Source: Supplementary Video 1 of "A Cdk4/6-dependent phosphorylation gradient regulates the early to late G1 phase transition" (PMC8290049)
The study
The authors tag endogenous proteins in hTERT-RPE1 cells (immortalised human retinal pigmented epithelial cells) to follow cell cycle entry in single living cells, and ask what the kinases Cdk4/6 and Cdk2 and the protein Rb do in it.

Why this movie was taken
It is the control in a test of the reporter line, for comparison with cells depleted of Cdk2 or Rb. Cells were transfected with non-targeting control siRNA (siCTRL); the text says recording began 36 h after transfection. Red is p27, a Cdk2 inhibitor, tagged with mCherry at its own gene; green is histone H2B tagged with eGFP at its own gene. The two signals are overlaid in one panel. The legend gives 48 h of recording; the methods give a frame every 10 or 20 min, which does not fit 216 frames in 48 h exactly, so the interval is unsure. No clock or scale bar is visible in the first or last frame.

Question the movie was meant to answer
How do the p27 and H2B signals behave over time in individual control-treated cells, and do the cells divide?

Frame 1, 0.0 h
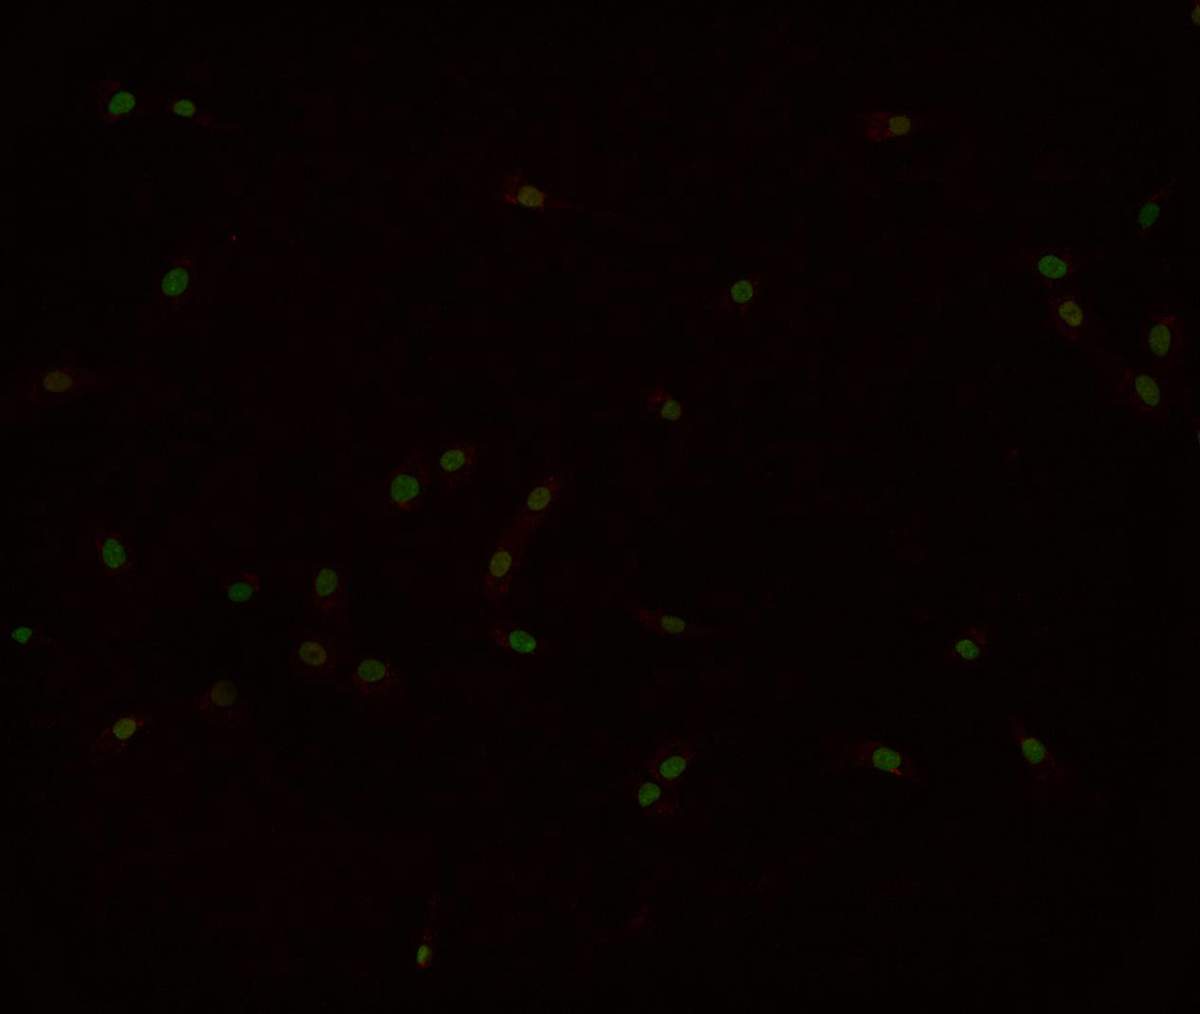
These RPE1 cells are sparsely plated epithelial cells, and each one must decide whether to stay in G0/G1 or commit to replicating its DNA. In the standard model, mitogens activate Cdk4/6, which phosphorylates Rb and so frees E2F to switch on S-phase genes, including cyclin E. p27 binds and restrains cyclin-Cdk2. As Cdk2 activity rises, p27 is phosphorylated and SCF-Skp2 helps destroy it, which reinforces entry. Histone synthesis is coupled to DNA replication, so H2B-eGFP made from its own gene should rise through S phase as well as mark chromatin. With non-targeting siRNA, Cdk2 and Rb should be intact, making this the baseline for the depletions.

The population starts out asynchronous or at least heterogeneous. Some of the roughly thirty nuclei carry clear p27-mCherry along with H2B, probably G0/G1 cells, while others show strong H2B and little nuclear p27, as expected of cells already past entry. One rounded nucleus is dim in H2B but retains p27. A single frame cannot assign phase. All the chromatin I can resolve lies in smooth, oval interphase nuclei, with no clear mitotic figure. The grainy mCherry-channel signal beside many nuclei may be lysosomal tag or autofluorescence, so nuclear signal is the safer p27 readout.

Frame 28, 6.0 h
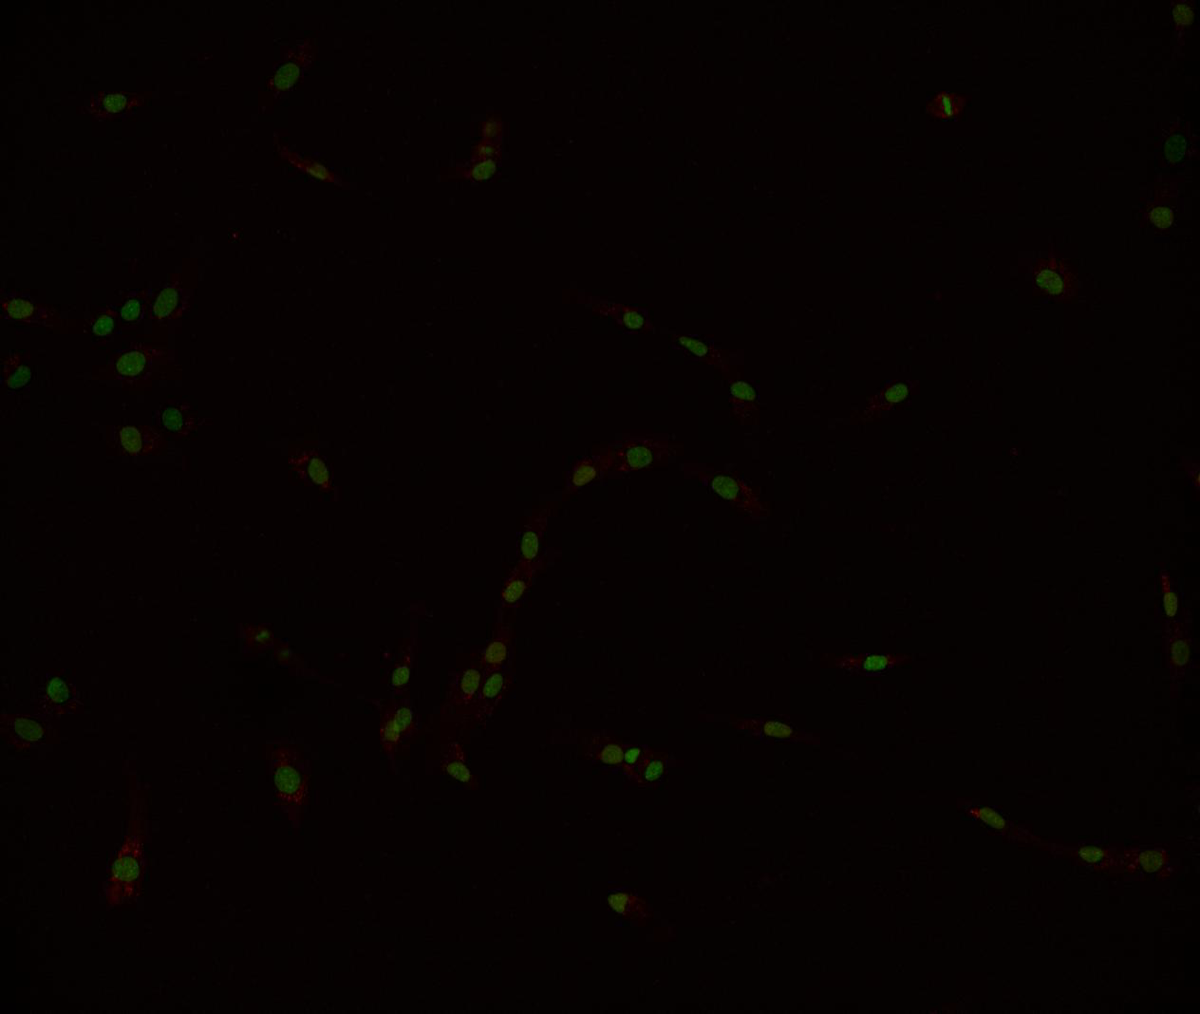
The cycling cells in this control population are now completing mitosis, so siCTRL has not blocked division. Near the centre, one H2B-bright nucleus with little p27 condenses and splits into two compact anaphase chromatin masses by 4.0 h. The pair becomes small sister nuclei within about an hour, and other plates and pairs appear between 3 and 5 h. Nuclei rise from about thirty to about fifty, although migrating cells crossing the field edge also alter the count. Several nuclei in the central cluster, probably recent daughters, now show p27 with H2B, as expected if p27 reaccumulates in early G1.

An isolated cell near the top right runs the later part of the cycle without a break. It begins clearly p27-positive, loses much of its nuclear p27 over the first two to four hours, enlarges while its total H2B roughly doubles, and reaches metaphase at 6.0 h. This order fits p27 destruction, then histone synthesis through S phase, then mitosis, so it probably began in late G1. Six hours is short for RPE1 S and G2, which hints that the true frame interval is longer. The mCherry signal around its plate may be p27 released after nuclear-envelope breakdown, or granular background in a rounded cell.

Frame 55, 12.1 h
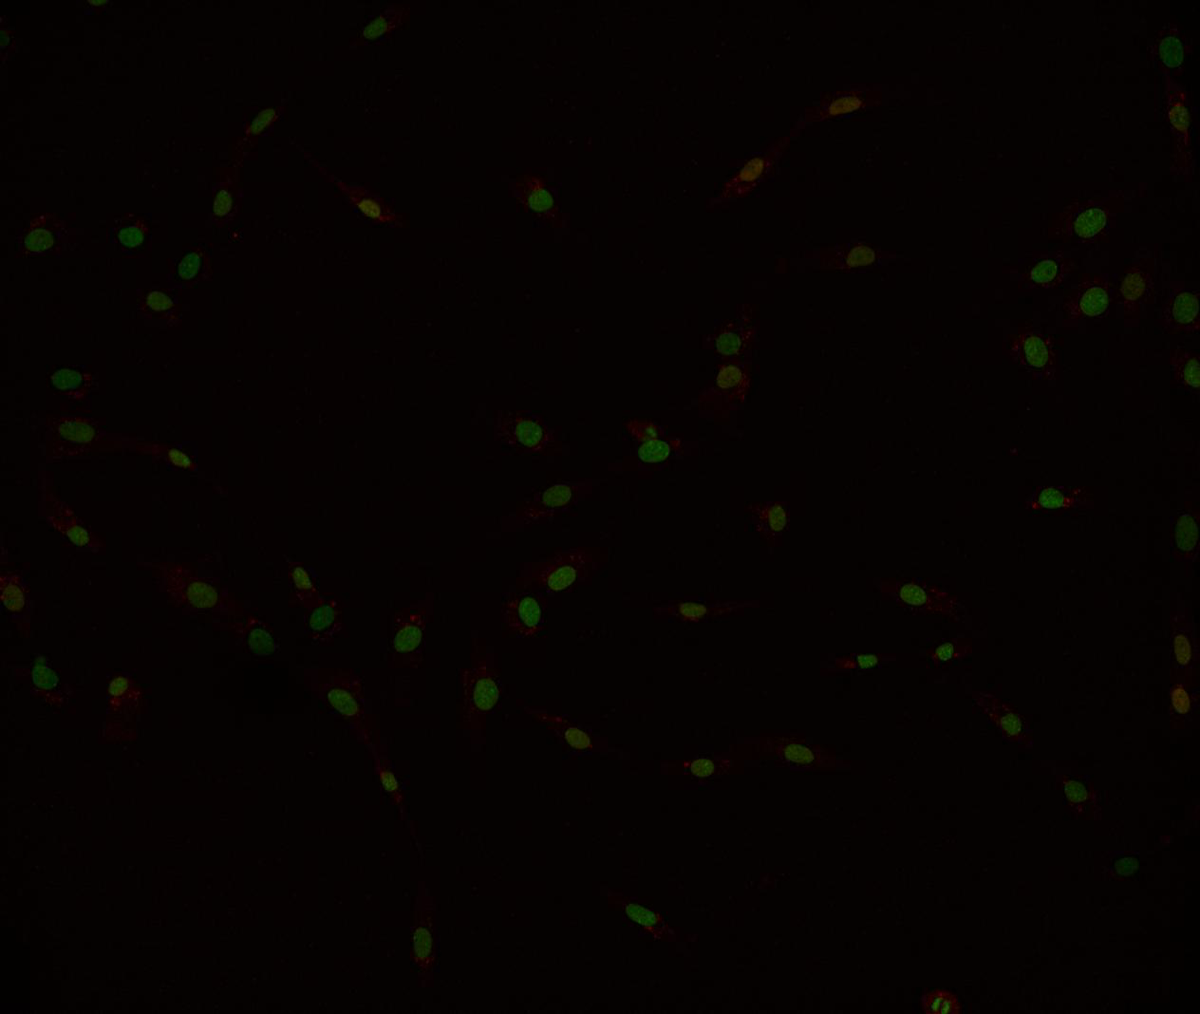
Newborn daughter cells are rebuilding nuclear p27 over several hours, which the previous note could only infer from a single time point. The top-right metaphase cell has split into two nuclei by 6.3 h. Its daughters, trackable because they are isolated, gain p27 by 10 h and are among the most p27-rich nuclei at 12.1 h, with modest H2B. The central sisters born near 4 h also shift from H2B-bright and p27-poor to clearly p27-containing, though less strongly. In other cells, APC/C-Cdh1 degrades Skp2 in G1, sparing p27; that probably operates here.

Other cells keep dividing, asynchronously. The compact, H2B-bright cell at right and a neighbour below it become close chromatin pairs near 11.2 h and separated small nuclei by 12.1 h, when a bottom-edge cell is in anaphase. Nuclei now number just over sixty, with migration contributing. A p27-positive cell beside the central sisters stays p27-positive and undivided, consistent with G0/G1. The top-right family now covers p27 loss, H2B rise, mitosis and p27 return in the daughters, although spread over two generations.

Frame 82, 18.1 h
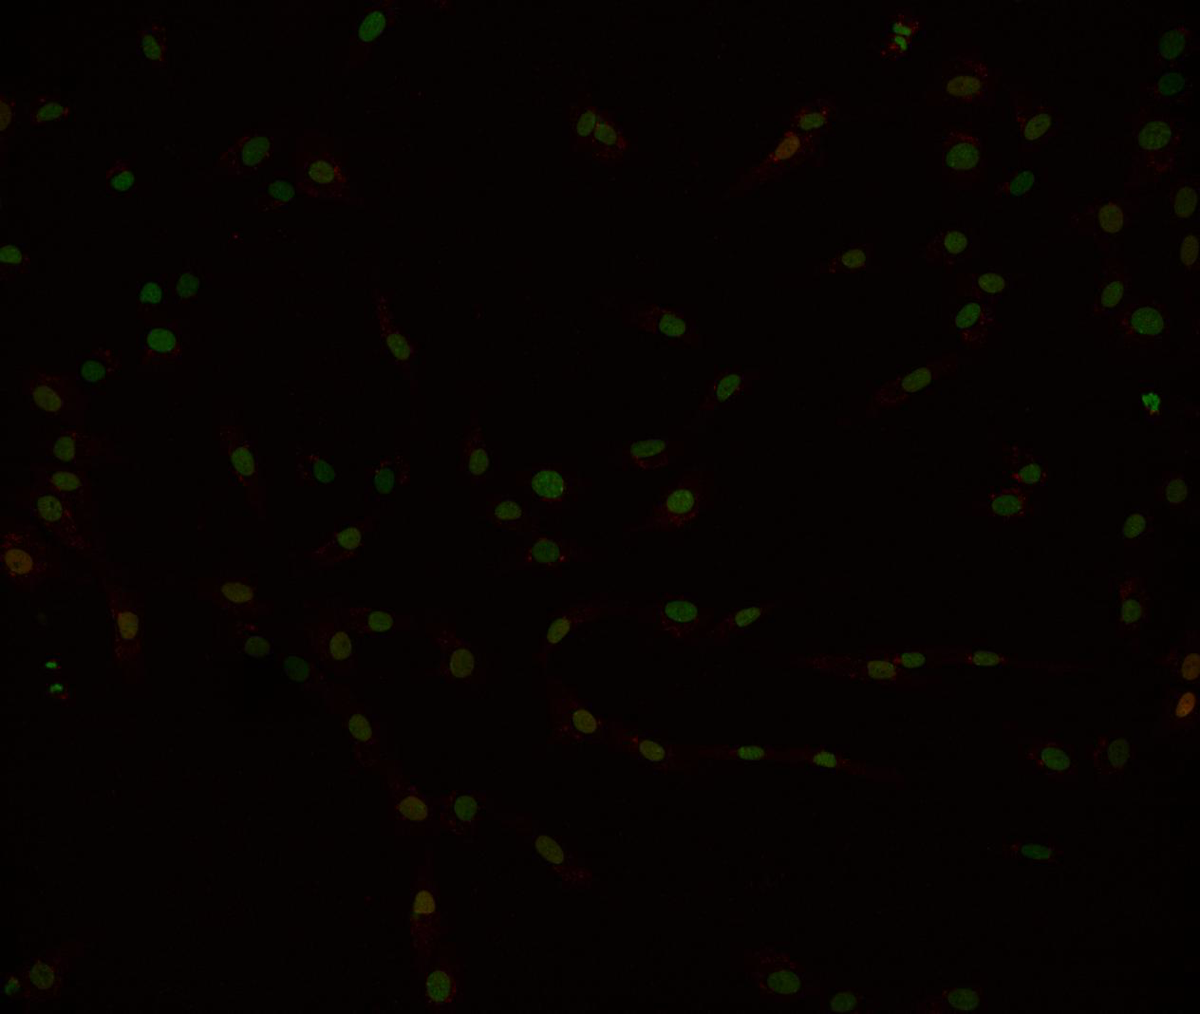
The population is passing through a broad wave of mitosis, about thirty divisions in six hours against about half that in the six before, and the cells that were H2B-bright and p27-poor supply nearly all of it. In the upper-right cluster, one such interphase nucleus condenses by 15.2 h and is two small nuclei by 16.1 h. At least one of these shows a visible p27 contribution by 18.1 h, extending the post-mitotic recovery already described. Other divisions are under way at 18.1 h, with separating chromatin near the top and left edges and a condensed figure at right. Nuclei now number just over ninety.

The isolated sisters born at 6.3 h begin to diverge. Both stay p27-rich until about 16.7 h, but by 18.1 h one remains so while the other has lost about two-fifths of its nuclear p27 over several frames and its nucleus has enlarged by about a quarter. It is probably destroying p27 as Cdk2 activity rises, though S-phase entry itself is not marked. The right-edge pair stays undivided and gains p27, suggesting a longer G0/G1 stay despite intact Cdk2 and Rb.

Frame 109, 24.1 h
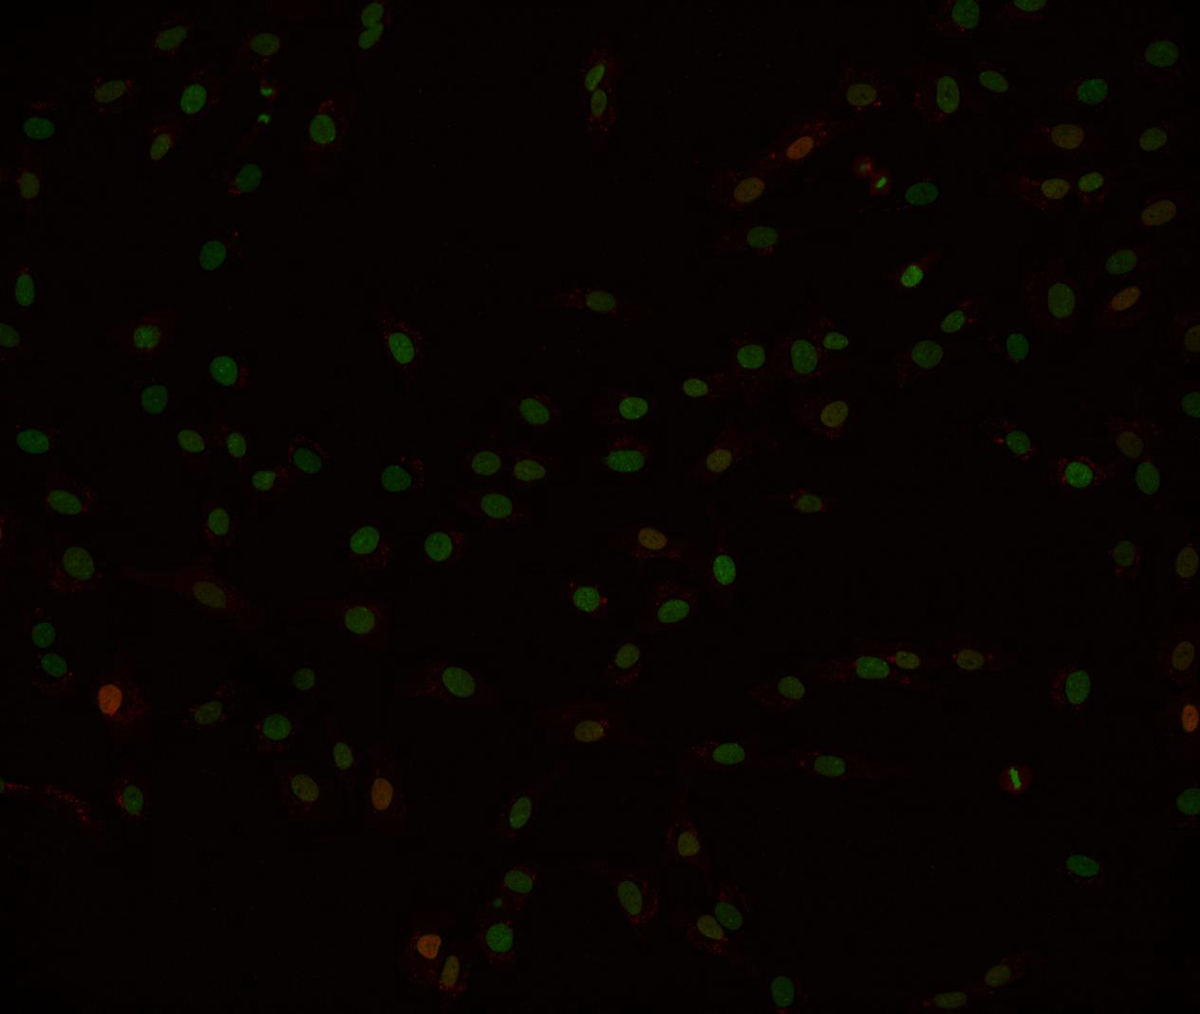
Commitment to replication now shows in single cells as loss of nuclear p27. One cell left of the field centre holds p27 until about 20 h, loses most of it by 22-23 h, and its nucleus grows larger and brighter in H2B by 24.1 h. This fits rising Cdk2 activity driving p27 destruction as histone synthesis starts, though S phase itself is not marked. A nearby cell does the opposite, becoming strongly p27-rich without dividing, so a field-wide signal change is unlikely. A few others, at the left and bottom, do likewise, probably as prolonged G0/G1.

One of the isolated sisters born at 6.3 h now completes the whole sequence. Its p27 drops to about a third of its plateau by 20 h, its nucleus enlarges and its total H2B more than doubles, and it condenses and divides at 24.1 h. Its sister stays p27-rich and undivided, so two cells from one mitosis can differ widely in when they commit.

Elsewhere, two central H2B-bright cells divide by 19.2 h, and at least one daughter pair slowly regains p27. An H2B-bright, p27-poor cell at lower right reaches metaphase at 24.1 h. Nuclei number just over a hundred and twenty.

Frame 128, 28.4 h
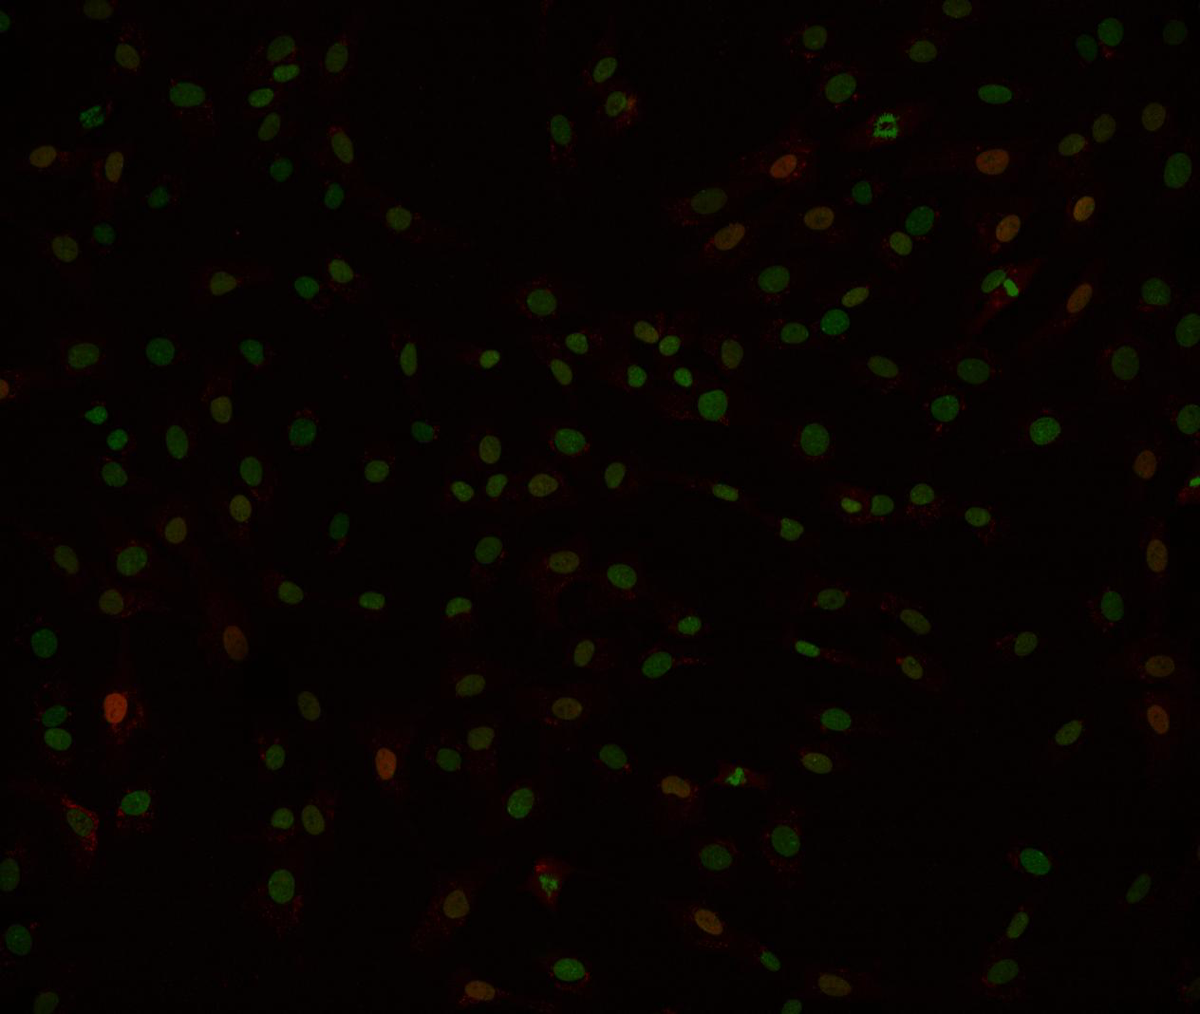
A dense burst of divisions runs through the central cells, and they come mainly from the H2B-bright, p27-poor pool. One such cell reaches metaphase at 26.3 h, and several nearby cells separate chromatin between 27.0 and 27.7 h. By 28.4 h their small daughter nuclei still show little p27, so mitosis takes well under an hour or so while p27 rebuilding is slower. Condensed or irregular, prometaphase-like chromatin in other cells shows entry continuing. Nuclei number about a hundred and seventy.

Earlier in the cycle, the p27-rich cell near the bottom edge loses more than half of its nuclear p27, in a steady fall that begins near 26 h, and its nucleus enlarges by about a fifth. Its neighbour gains p27 over the same hours, so this is a change in one cell and not in the imaging. A migrating central cell also loses p27, more gradually. Both remain undivided, consistent with rising Cdk2 activity promoting p27 destruction. The bottom cell's earlier prolonged G0/G1 label was therefore too broad: high p27 looks reversible. Two lower-left cells stay p27-rich throughout, and more upper-right cells become so, probably still in G0/G1.

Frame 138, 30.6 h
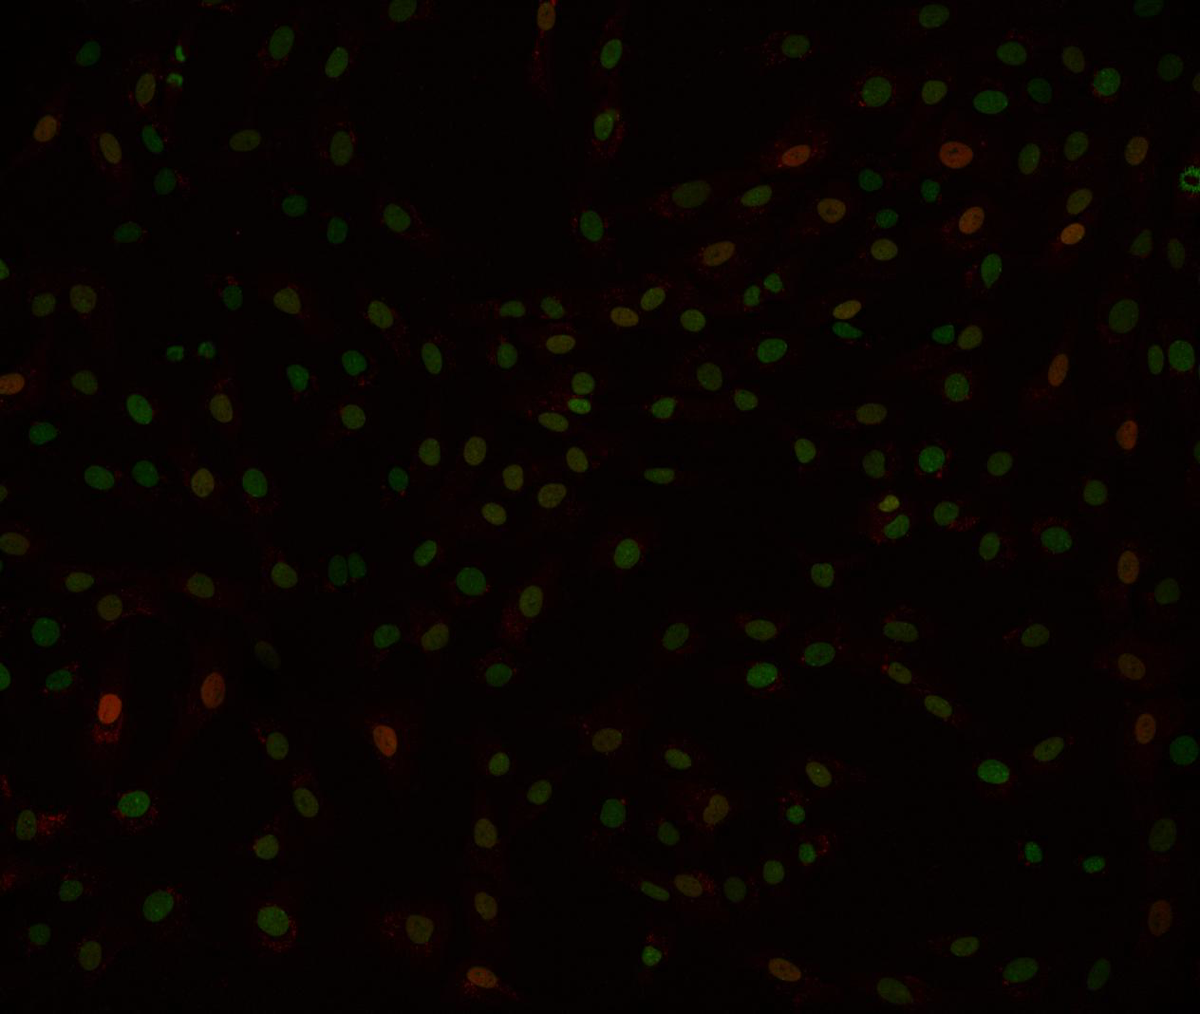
Cells in G2 keep feeding mitosis, and one isolated cell now shows this exit cleanly. At lower right, an H2B-bright, p27-poor nucleus is still in interphase at 28.4 h, has condensed by 29.9 h, separates its chromatin at 30.1 h, and has become two small, well-spaced nuclei by 30.6 h. A large H2B-bright central cell follows almost the same course. Both sets of daughters remain p27-poor, as expected if p27 must be resynthesised and spared from Skp2 after mitosis. Late-mitotic chromatin at top left and a condensed ring at the right edge show that division continues.

Many nuclei in the central cluster now carry modest p27. Some are probably daughters from the 26-28 h burst, but crowding prevents secure tracking. The strongly p27-rich cells at lower left and upper right stay undivided without clear p27 loss, consistent with continued G0/G1. Control cells with intact Cdk2 and Rb therefore still differ widely in how long they delay commitment.

